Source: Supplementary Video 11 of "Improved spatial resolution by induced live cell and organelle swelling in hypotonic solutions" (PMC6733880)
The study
The authors replace the culture medium of live cultured mammalian cells with deionised water, or a water/medium mixture, and later put medium back. They image fluorescently marked organelles to see how they respond and whether the treatment is useful for light microscopy.

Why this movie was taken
It follows single mitochondria at high magnification through the treatment, as a check for possible organelle damage. It shows mitochondria of one live U-2 OS cell (human) expressing mCherry-Mito, a marker of the mitochondrial matrix, shown in greyscale. Each frame is a maximum intensity projection of a spinning disk confocal stack (100x objective, 65 nm pixels, 500 nm z-steps). Single panel; 61 frames, printed clock 0 to 300 s, so about 5 s apart. Scale bar 1 µm. Hypotonic solution is applied during the recording and, according to the text, culture medium is returned; the exact times are not known here because the available legend is cut off.

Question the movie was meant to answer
Do the shape, size and number of individual mitochondria change during the treatment, and if so, how and when?

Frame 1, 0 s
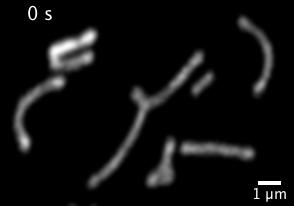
These are mitochondria of a human U-2 OS cell, still in the elongated form typical of a cell under normal osmotic conditions. Most are slender tubules about 0.4 µm wide, close to the resolution limit, so their true calibre may be smaller. They range from a rod of roughly 1 µm to a three-armed mitochondrion spanning about 7 µm, with matrix signal running unbroken through its branch point. Near it lie curved tubules, a straight one and a tightly folded, brighter one, which may hold more marker or overlap itself in projection. None is spherical, and I see no sign of swelling yet.

mCherry-Mito fills the matrix, the compartment enclosed by the inner membrane; the outer membrane and cristae are not labelled. In other work, mitofusins and OPA1 fuse mitochondria, Drp1 divides them, and microtubules help to stretch and position them.

Hypotonic medium should draw water into the cytosol and then into the solute-rich matrix. The folded inner membrane has spare area, so the matrix can expand without immediate rupture, and tubules may shorten and round up. The test is whether each mitochondrion swells as one unit, divides into several or loses its matrix protein, and whether its shape recovers when medium returns.

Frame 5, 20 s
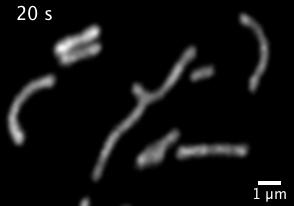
The mitochondria are still moving and bending as individual tubules, with no osmotic swelling yet. Their calibre stays near 0.4 µm, none rounds up, and the mitochondria followed from the start neither divide nor fuse. Matrix signal remains continuous through the three-armed mitochondrion's branch point, while its longest arm goes from a smooth arc to a shallow S. The short rod pivots early. The club-ended mitochondrion swings by a few tens of degrees, mostly in the last 5 s. The folded mitochondrion and its curved neighbour, almost touching at first, end about half a micrometre apart.

Neighbours move in different directions, which argues against a simple stage shift. Motors pulling along microtubules, and cytoskeletal or cytoplasmic movement, probably bend and turn these flexible tubules, though none of these is labelled. Either the hypotonic medium has not arrived or too little water has entered the matrix to widen it measurably. This interval therefore serves as a baseline: bending and displacement alone are not signs of damage.

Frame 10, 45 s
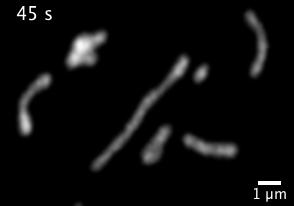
The mitochondria are now shortening together, the first change that fits an osmotic response. Each of the two curved tubules goes from nearly 4 to about 3 µm, the straight one from 3 to 2.4 µm, and the rod becomes a stubby oval; most of this builds up progressively after 25–30 s. The left-hand curved tubule thickens and brightens at its ends while its middle stays thin, suggesting that matrix contents are redistributing.

The three-armed mitochondrion's side arm shrinks to a nub by 35 s and is gone at 40 s. No detached piece appears, so the arm probably merged into the trunk rather than dividing off, though rotation in projection could hide it. The folded mitochondrion compacts, its brightness partly reflecting overlap.

Water entry probably favours rounder shapes, perhaps helped by weakened cytoskeletal pull; tilting alone would hardly shorten them all. A 25% shortening at constant volume would widen a tubule only about 15%, too little to measure here, so volume gain is unproven. None has visibly divided.

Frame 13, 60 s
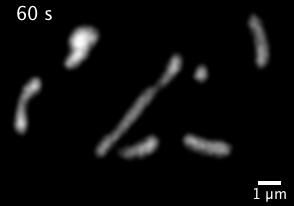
The mitochondria keep shortening as whole units, and the longest one is now developing a local constriction. It contracts from about 6.2 to 5.4 µm, while roughly a quarter of the way from its upper end a shallow narrowing sharpens into a thin, dim neck by 60 s. Faint matrix signal still crosses the neck, so this is not yet division. Drp1 could be tightening a ring there, or rising membrane tension could be driving a pearling-like instability that pushes matrix to either side; the marker cannot distinguish these.

The right-hand curved tubule shortens from about 2.9 to 2.3 µm and the left-hand one from 3.0 to 2.5 µm, both straightening somewhat. The short rod is now almost round, and the folded mitochondrion draws its protrusions into a bright head with one tail. This fits continued osmotic rounding, although widening remains slight. The club-ended mitochondrion mainly swings round, fastest between 50 and 55 s, so some local forces or flow still act on it.

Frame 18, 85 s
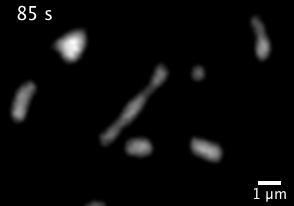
The mitochondria are now widening as they shorten, the first clear thickening since hypotonic exposure. The one beside the longest mitochondrion's lower end goes from about 1.8 to 1.2 µm and becomes a broad oval; its neighbour goes from 2.2 to 1.5 µm. Both broaden by only about 10–20%, which shortening at constant volume can fully explain, so water entry into the matrix is plausible but a volume gain is unproven. The left-hand one shortens from 2.6 to 1.9 µm while its thin middle fills out, so matrix is also redistributing inside it.

The longest mitochondrion contracts to about 4.4 µm and gains a second, shallower narrowing. Its first neck fades until 75 s and refills by 80–85 s, which favours stalled pearling over a completed Drp1 division. In other work, calcium influx can cause pearling within seconds without the canonical fission machinery (PMC13627768).

The folded mitochondrion pinches into two lobes at 65–75 s, yet becomes one compact body by 85 s: the constriction relaxed, or the lobes overlap in projection. The mitochondrion beyond the short rod gathers its matrix into one bulb with a thin tail. I see no completed division; the one appearing at the field's edge probably drifted in.

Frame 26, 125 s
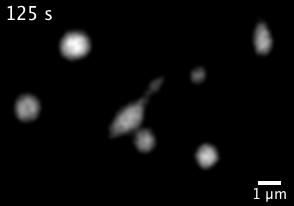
The mitochondria are now rounding up into near-spheres, each as a whole unit. The small one beside the longest rounds first, by about 100–105 s, the lower-right one follows by about 120 s, and the left-hand one goes from a 1.9 µm rod to a sphere about 1.1 µm across. The folded one relaxes into a bright ball of about 1.3 µm. For the left-hand one, these dimensions suggest volume gain, probably water entering the matrix; for the two lower ones, rounding at nearly constant volume is enough.

The longest mitochondrion loses its second narrowing by 90 s and shortens from about 4.4 to 3.5 µm. Its body swells to a spindle while the upper lobe shrinks and dims. Matrix is probably draining through the neck, driven by higher pressure in the narrower lobe. The neck almost vanishes at 105–110 s but is visible again by 120 s, so division is not shown, which supports pearling. Its small neighbour now touches the body without visible fusion.

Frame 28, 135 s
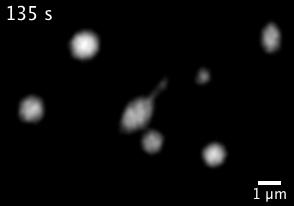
The longest mitochondrion is emptying its upper lobe and rounding up the rest, still as one unit. It shortens from about 3.6 to 3.2 µm, and its body changes from a spindle to a blunt oval, roughly 1.05 to 1.25 µm wide. The lobe, still distinct at 130 s, is by 135 s a thin, dim tail with only a slight bead, joined to the body by continuous matrix signal. Matrix has probably drained into the body, further favouring pearling over Drp1 division, though brief focus changes could exaggerate the lobe's loss. The lobe held little matrix, so body shortening and perhaps water entry must account for most of the widening.

The mitochondrion nearest the upper edge rounds more slowly, from about 1.4 to 1.3 µm long. The already spherical ones keep their size, and roughly their signal relative to one another, so over these 10 s none swells measurably or empties alone. A loss shared by all would not show, because each frame appears scaled to its brightest mitochondrion. All shift the same way, suggesting cell or stage drift, and the small neighbour still has not fused with the body.

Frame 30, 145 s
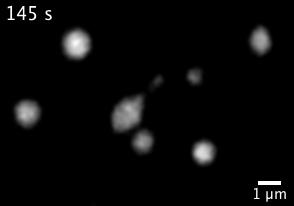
The longest mitochondrion's thin tail is losing its continuous link to the body, making this the strongest candidate so far for a division. At 140 s only a faint thread spans the neck. By 145 s a gap of about 0.3 µm without detectable matrix signal separates a dim remnant from the body. Either the inner membrane has severed or the neck holds too little mCherry-Mito to see, perhaps under an intact outer membrane; this neck has nearly vanished and returned before.

The body broadens slightly into a teardrop still pointing at the remnant, and their combined span stays at about 3.1–3.3 µm, so a thin tether may persist. Draining and thinning before the break fit pearling followed by scission, but Drp1 could make the final cut.

The mitochondrion near the upper edge widens slightly; the spheres stay much the same size, and the small neighbour remains unfused. Besides a shared drift, unequal displacements suggest that the cytoplasm is also deforming.

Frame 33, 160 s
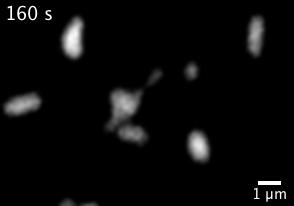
The mitochondria have abruptly begun to elongate again, as expected if medium has returned and water is leaving the matrix. Only slight stretching shows by 155 s, and the main change comes in the last 5 s, far faster than the rounding. The left-hand sphere goes from about 1.2 µm to a rod of about 1.7 by 0.8 µm, and the formerly folded one becomes a bent bean 1.8–1.9 µm long. The one near the upper edge and the lower-right one also lengthen and narrow, and the small neighbour beside the longest turns from a sphere into a short rod. Their axes differ, which argues against one common flow or blur.

Losing water would leave membrane slack, letting spheres deform; renewed cytoskeletal pull may set direction. Blur-limited dimensions suggest little or modest volume loss, so shrinkage is unproven.

The longest mitochondrion's body becomes irregular and extends a new protrusion alongside its small neighbour, without clear fusion. Faint signal nearly rejoins its remnant, so the 145 s gap was more probably a thin tether than a division. The spheres deform without fragmenting, and none empties relative to the others.

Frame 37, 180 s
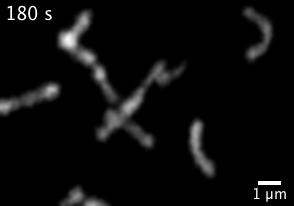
The mitochondria are returning to tubules within 20 s, much faster than they rounded. The lower-right one goes from about 1.4 by 0.9 to 2.5 by 0.5 µm and the one near the upper edge from 1.8 by 0.7 to roughly 3 by 0.45 µm, close to the starting calibre. These sizes suggest some matrix volume loss, as expected if medium has returned, but blur limits the estimate. Both dim relative to the still compact folded one, as their matrix spreads into tubules, with no visible burst.

The left-hand mitochondrion draws into two bulbs on a thin bridge at 170–175 s, then its bridge refills by 180 s, a transient pearling without division. The longest extends a bulb-tipped side arm from 165–170 s, while continuous signal again joins its remnant, strengthening the tether reading of the 145 s gap. Its small neighbour stretches across its lower end from 165 s; one half probably forms the arm leaving the crossing and the other the nub opposite, so overlap rather than branching may make this cross. Cytoskeletal pull on slack membrane probably drives these extensions. By 180 s the formerly folded mitochondrion's arm reaches the side arm, and the short rod reaches the remnant; both are contacts, with fusion unproven.

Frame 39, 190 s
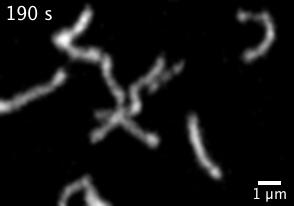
The mitochondria are completing their return to slender tubules, with the remaining swollen regions now drawing out. The lower-right one lengthens from about 2.5 to 3 µm and narrows to roughly 0.4 µm, longer than its starting rod. The formerly folded mitochondrion's knot shrinks, and the beads along its arm spread into a smoother tubule, so matrix is probably redistributing as tension pulls slack membrane out. Near the upper edge, one mitochondrion instead gains a thin, dim stretch behind a bulbous end, still spanned by matrix signal.

The longest mitochondrion's central swelling empties by 185 s, and its trunk kinks by 190 s, leaving only faint signal to the crossing below. That is a possible division or a stretched neck. The dim short rod separates from the upper tip by 185 s, favouring contact over fusion there; the crossing itself remains ambiguous in projection. Signal and background both sharpen at 190 s, so the brightening need not mean more matrix protein.

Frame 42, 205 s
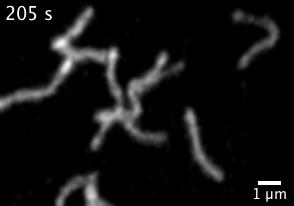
The mitochondria are nearly all tubules again and are now making contacts, while their remaining swellings even out. The left-hand tubule closes a gap of about 0.5 µm to the formerly folded mitochondrion by 200 s and still touches it at 205 s. Fusion is possible, but one matrix marker in projection cannot show whether their contents mix. The short rod likewise swings alongside the longest mitochondrion's upper arm and overlaps it in a Y.

Signal again links the longest mitochondrion's trunk to the crossing from 195 s, so the weak link at 190 s was more probably a stretched neck than a division, although overlap could mimic this.

The arm ending in a bulb, probably one end of the small neighbour, largely loses that bulb by 195 s and curves as it lengthens, fitting matrix spreading along it. Near the upper edge, one mitochondrion extends from about 3.3 to 4.2 µm; its thin, beaded stretch persists without a clear break. The lower-right one lengthens only slightly, so recovery there is slowing. All mitochondria dim and recover together around 195 s, which reflects display scaling and says nothing about matrix loss.

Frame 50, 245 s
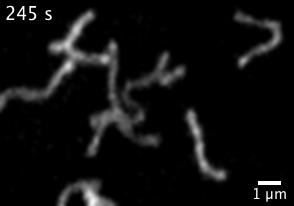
The mitochondria are holding their recovered tubular form and now mainly bend and slide past one another, so osmotic recovery seems to have levelled off. The lower-right one stays about 3.5 µm long and slender while its lower end bends into an elbow; near the upper edge, the thin stretch persists and is more evenly filled by 245 s. Local cytoskeletal forces probably drive such bending.

The contacts look more like touching than completed fusion. The formerly folded mitochondrion's end slides roughly half a micrometre past the left-hand tubule, whose tip stays against its side. Between 220 and 225 s, the short rod peels off the longest mitochondrion's upper arm: its outer tip stays put while its inner end retracts, leaving it about 1.2 µm long and still touching.

That retraction exposes a thin, dim arm curving into a slack hook. Its link to the crossing almost disappears at 240 s but faint signal returns at 245 s, so division remains unproven. No mitochondrion visibly swells again or loses its matrix signal.

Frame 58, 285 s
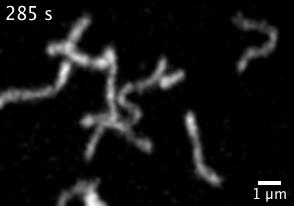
The mitochondria keep their recovered tubular form and continue only local bending and sliding, with no renewed swelling 40 s later. The lower-right one keeps nearly the same length while its elbow opens. The one near the upper edge turns from a sharp bend into a wavy curve.

One contact now resolves. The long tubule running out of the field pulls its tip away from the formerly folded mitochondrion, leaving a clear gap by 280 s, so they had probably only touched. Conversely, the formerly folded mitochondrion's other end stays joined to the longest one's side arm without a visible gap, as it has since about 180 s. A contact this lasting may be fusion, but stable overlap would look the same, and a single matrix marker cannot show mixing.

The longest mitochondrion's slack hook stays linked to the crossing by matrix signal, so the near-break at 240 s was probably a thin neck. At the crossing, the short nub, probably the small neighbour's other end, extends and ends in a small bulb, mostly after 270 s, probably through cytoskeletal pull. Every mitochondrion still holds matrix marker, with no confirmed fragmentation.

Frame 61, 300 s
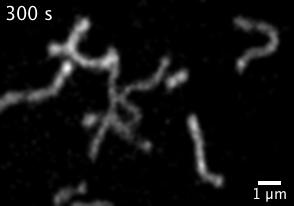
The mitochondria end the recording as slender tubules still bending and touching, with no return of swelling. The short rod leaves the longest mitochondrion's upper arm: they overlap at 290 s, then a clear gap opens by 295–300 s, so that long contact probably never became fusion. The slack hook presses against the longest one's side arm by 295 s and forms an X-shaped crossing, probably through cytoskeletal pull; its own faint link to the lower crossing weakens at 290 s and returns.

Two bulb-tipped branches at that crossing, probably the two ends of the small neighbour lying across the longest, now have very dim stalks. Thin necks, a focus change or early division could explain this, and the movie stops before it can be settled.

Overall, individual mitochondria shortened and rounded over about two minutes, then became tubules again within about 30 s of 155 s, presumably after medium returned. Lasting division or fusion remains unproven, so their exact number is uncertain, but every mitochondrion followed still holds matrix marker, and none emptied or fragmented on its own. This argues against gross damage, though display scaling hides any gradual loss shared by all, and membrane potential and respiration are not tested.

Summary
The mitochondrial matrix is enclosed by membranes with spare area, so water can enter and round a tubule without bursting it. The movie began with mitochondria as mobile tubules about 0.4 µm wide. From 25–30 s they shortened together, as expected if hypotonic medium was drawing water in, and they widened slightly by about 85 s. Most were near-spheres by 125–145 s, each rounding as a whole. The longest instead necked in a pearling-like way: a neck formed by 60 s, its upper lobe probably drained into the body, and a gap without detectable signal appeared at 145 s.

From about 155 s, presumably after medium returned, the mitochondria elongated abruptly and were mostly tubules by 180–190 s. Osmotic water loss probably left slack membrane that cytoskeletal forces could draw out, though neither was labelled. Thereafter they bent, touched and extended without swelling again. No mitochondrion emptied relative to the others, so gross rupture of single mitochondria is unlikely. A gradual loss shared by all cannot be judged, because each frame appears scaled to its brightest mitochondrion, and membrane potential and respiration were not tested.

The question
The movie answers this partly: clearly for shape, moderately for size, weakly for final number. Tubules at 0 s become short rods at 85 s and mostly spheres at 145 s, then tubules again by 205 s, persisting to 300 s. Length falls and width rises reversibly. The left-hand mitochondrion's dimensions suggest volume gain; the lower-right one's do not, and blur prevents a firm estimate. Only the matrix is seen: in the study's Supplementary Video 10, an outer-membrane marker forms rings around the rounded matrix. The seven mitochondria visible at the start correspond to seven main bodies at 145 s, plus the longest one's faintly connected remnant, so rounding caused no widespread fragmentation. After recovery all seven can probably still be traced, with the small neighbour lying across the longest, but contacts and dim necks keep the count uncertain. One cell, without an untreated control, limits generality.

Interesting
First, rounding took about two minutes but recovery about 30 s. In Supplementary Video 10, U-2 OS mitochondria also round over roughly a minute or more, are still round at 225 s and are tubules by 240 s, with medium returned from 210 s. The asymmetry is therefore not peculiar to this cell, but solution exchange could still cause it. Surviving microtubules may speed recovery: in COS-7 cells they stay largely intact after 5 min in water, while vimentin dissolves (PMC6755523). Test with a flow dye, outer-membrane marker and nocodazole.

Second, the longest mitochondrion's necks nearly vanished and returned, including the 145 s gap, whose signal came back by 160–180 s. Tension-driven pearling may empty a neck without cutting it; I am moderately confident, as projection overlap could mimic reconnection. Test with Drp1 labelling or knockdown, super-resolution membrane imaging and matrix photoactivation.

Third, recovery restored tubules but not the original layout: the longest mitochondrion lost a side arm by 40 s, then extended a new bulb-tipped one after 165 s, which stayed joined to the formerly folded mitochondrion from about 180 s to the end. Two other apparent branches are probably the ends of its small neighbour. Motors might pull tubes from slack membrane; whether the lasting junction is fusion is unknown. Test with labelled microtubules, kinesin inhibition and photoactivation to distinguish true branches from touching neighbours.

